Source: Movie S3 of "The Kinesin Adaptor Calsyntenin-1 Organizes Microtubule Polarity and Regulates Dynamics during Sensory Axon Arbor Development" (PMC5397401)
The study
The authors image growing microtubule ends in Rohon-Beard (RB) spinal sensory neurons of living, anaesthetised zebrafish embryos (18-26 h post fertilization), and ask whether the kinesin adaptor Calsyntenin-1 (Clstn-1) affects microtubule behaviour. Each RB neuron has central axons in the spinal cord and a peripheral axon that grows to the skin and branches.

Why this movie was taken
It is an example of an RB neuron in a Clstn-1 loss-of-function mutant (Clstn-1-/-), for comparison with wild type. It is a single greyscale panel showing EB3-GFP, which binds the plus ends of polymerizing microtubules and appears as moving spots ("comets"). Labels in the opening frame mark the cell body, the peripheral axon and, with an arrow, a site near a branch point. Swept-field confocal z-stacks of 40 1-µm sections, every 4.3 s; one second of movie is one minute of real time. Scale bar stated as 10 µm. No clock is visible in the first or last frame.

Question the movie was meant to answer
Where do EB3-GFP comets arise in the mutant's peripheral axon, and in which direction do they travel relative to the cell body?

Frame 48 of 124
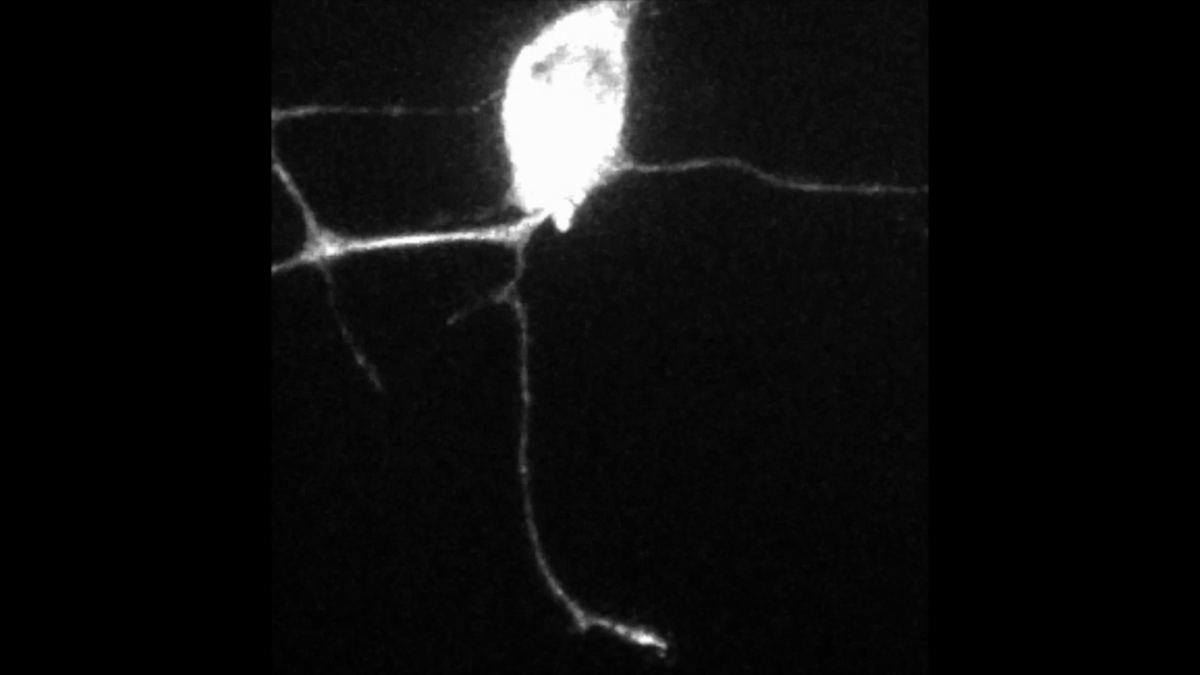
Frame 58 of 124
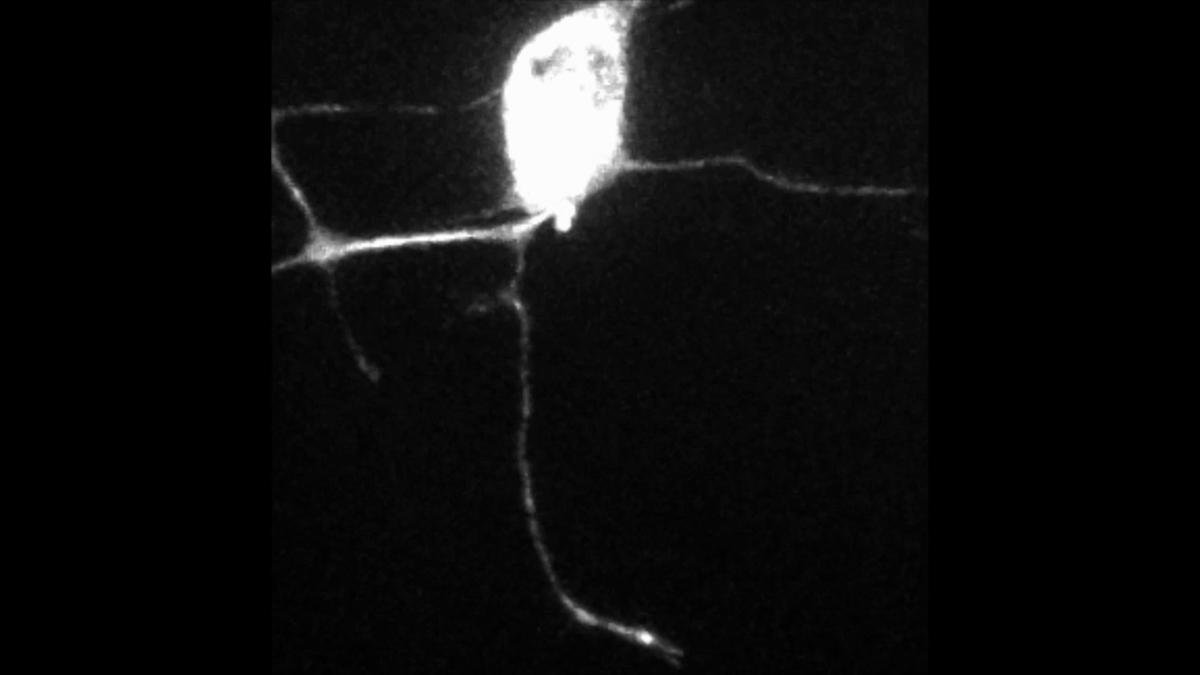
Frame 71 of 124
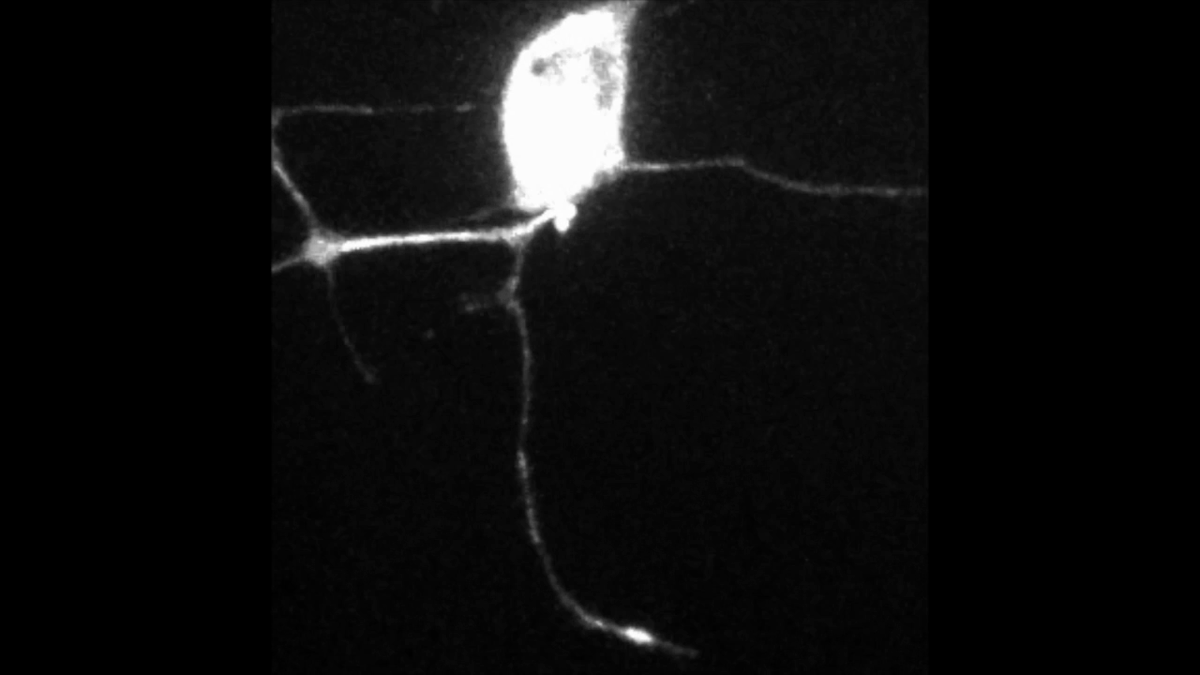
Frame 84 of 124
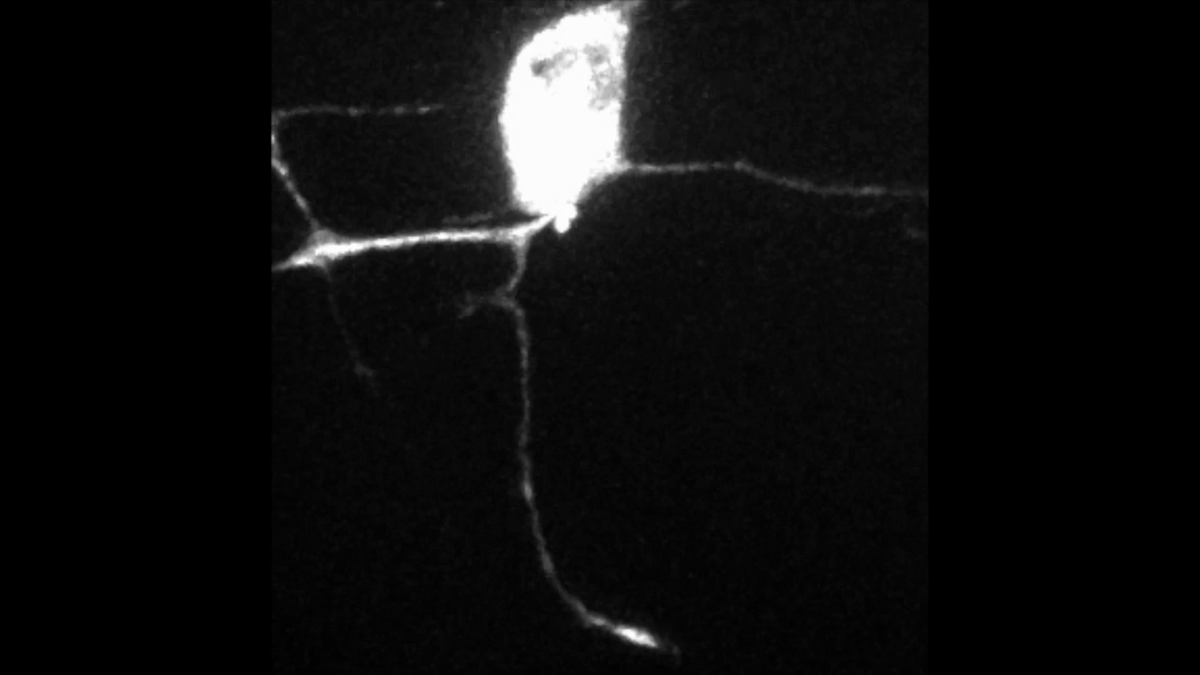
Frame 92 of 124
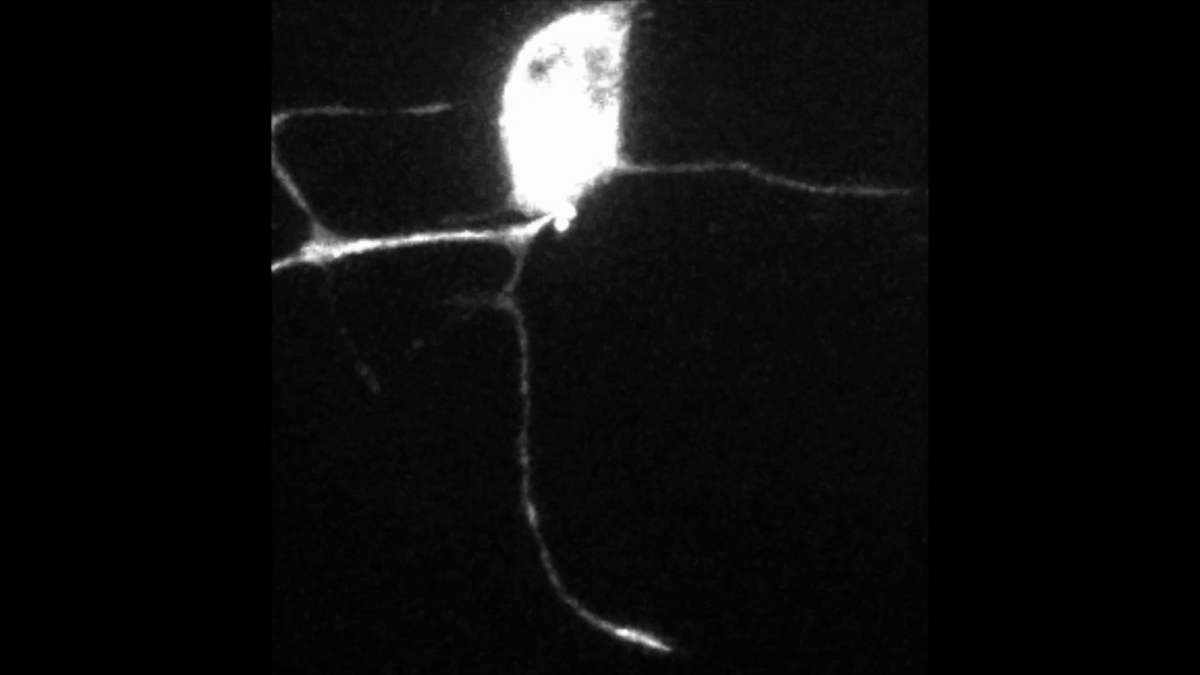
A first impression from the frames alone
A plus end dwells at the branch point, then grows toward the soma through the neck. Seen: an EB3-GFP spot stands out just on the tip side of the branch point, lingers roughly 15 s or more, crosses to the soma side and reaches the axon base at about the speed of the outward comets. Known: EB3 marks growing plus ends, so at least one microtubule here is plus-end-in, which is unusual in an axon. The authors flag the event, but not the dwell before the run. Inference: the dwell could be a slow start at a nucleation or severing site, or a microtubule growing out of the side branch and turning somaward at the shaft. The second route would need no inverted nucleation: a microtubule with its plus end toward the branch base simply enters the shaft.

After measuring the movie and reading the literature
A backward-growing microtubule may pause near a branch
In one event in one mutant zebrafish sensory neuron, an EB3 spot sits for about 17 s just beyond a new branch point and a growing microtubule end then runs toward the cell body at ordinary speed; that the two are the same microtubule is likely but not proven, and two outward-growing ends in the same axon also waited before running, away from any branch.

A growing microtubule plus end normally moves away from the cell body in an axon. In this one Calsyntenin-1 mutant neuron, one runs the other way through the short neck to the thick process. Does it first linger at the branch point, and did it come out of the side branch?

First, what is not shown. The waiting spot and the running spot cannot be proved to be one comet: the peak jumps across the junction between 4.3 s samples, and two spots coexist afterwards. The cause of any wait is untested, because only EB3 was imaged. The count is one event.

The run is real. The spot goes from above the junction at frame 69 to the base by 79-82, at 4-6.6 um/min depending on the fit. No other time in the movie gives a match (0 of 27).

The wait is also visible. In raw pixels the brightest point at the bend stays within about 0.4 um from frame 58 to 67, about 17 s. No other time at that site matches (0 of 30), though 26 of 336 windows elsewhere on the shaft do. Before it, the signal comes in from the tip side at about 3.4-4.8 um/min, perhaps from 2.5 um away; this stretch rests on few points, and the bend is changing shape. Against all this, the bend was already bright at frames 33 and 41.

The side-branch route is disfavoured. A comet enters the branch at frames 33-56, and branch signal at 58-69 lies beyond a dim gap and drifts outward. A non-growing microtubule would be invisible, so it is not excluded.

Nor is waiting special to the branch. Two of four outward comets tracked in this axon wait on unbranched shaft before running; the other two slow instead. In the other movies one of three morphant tracks waits clearly, and one of two wild-type tracks may sit for about 9 s. No genotype claim follows.

The paper already reports this comet and its branch-point origin and plots origin distances. Its panels start after the wait, and the text, read in full, does not describe it. Branch-point initiation is known in fly dendrites. What remains is a small detail: the comet probably appears just beyond the branch point and pauses there before crossing. Sub-second imaging with a nucleator label would decide.

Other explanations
1. Two spots: persistent EB3 brightness at the bend plus a separate comet born at the junction or neck (about 30%). For: bend bright at frames 33-43, residual spot at 69-79. Against: the hold at 58-67 is unmatched at 30 other times at that site.
2. Microtubule growing out of the side branch and turning somaward (about 5%). Against: a comet passes from neck INTO the branch at frames 33-56 (p=0.003), and at 58-69 the branch spot lies beyond a dim gap and drifts outward. On paper for it: two 'inward' fits had p=0.03 and 0.01, but both lie at the slowest allowed slope, on nearly stationary branch signal. A microtubule that is not growing carries no EB3, so not excluded.
3. Comet from much farther down the shaft (about 5%): not traceable beyond about 75 px. A nearby arrival is part of the best explanation.
4. Drift or repeated frames: rejected for the run; reshaping may contribute to the approach.

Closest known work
Nearest: PMC5397401 (source, opened): same comet and origin near a branch. Left as new: only the roughly 17 s hold on the tip side before the run.
PMC7067398 (opened in part): EB1 comets spawn more at branch points in fly dendrites, with nucleation-site markers; no axon.
PMC4947180 (opened in part): augmin depletion raises somaward EB3 comets in mammalian axons from under 4% to about 11-17%; no branch-point wait in the passages read.
PMC7394546 (opened in part): fly plus ends turn toward the axon and are proposed to stall at dendrite entry through Kinesin-2; different site.
PMC9596160 (opened in part): same neurons and EB3 assay in klc4 mutants, retrograde percentage unchanged.
PMC9550224, PMC11703082, PMC5940173: search openings only.

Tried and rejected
Withdrawn from my first version: 'slow starts in 3 of 3 morphant and 0 of 2 wild-type comets' (one morphant track first moves outward; one wild-type track sits about 9 s), and a steady creep of 3 um/min (raw pixels show an approach, then a hold). I had also left out the near-ordinary-speed approach that passed in a check. Side-branch origin: only outward motion found. Branch-specific waiting: rejected by outward comets on unbranched shaft. Two-spot fit: unstable before frame 69. Not possible here: nucleation or severing markers, faster sampling, systematic count across genotypes.

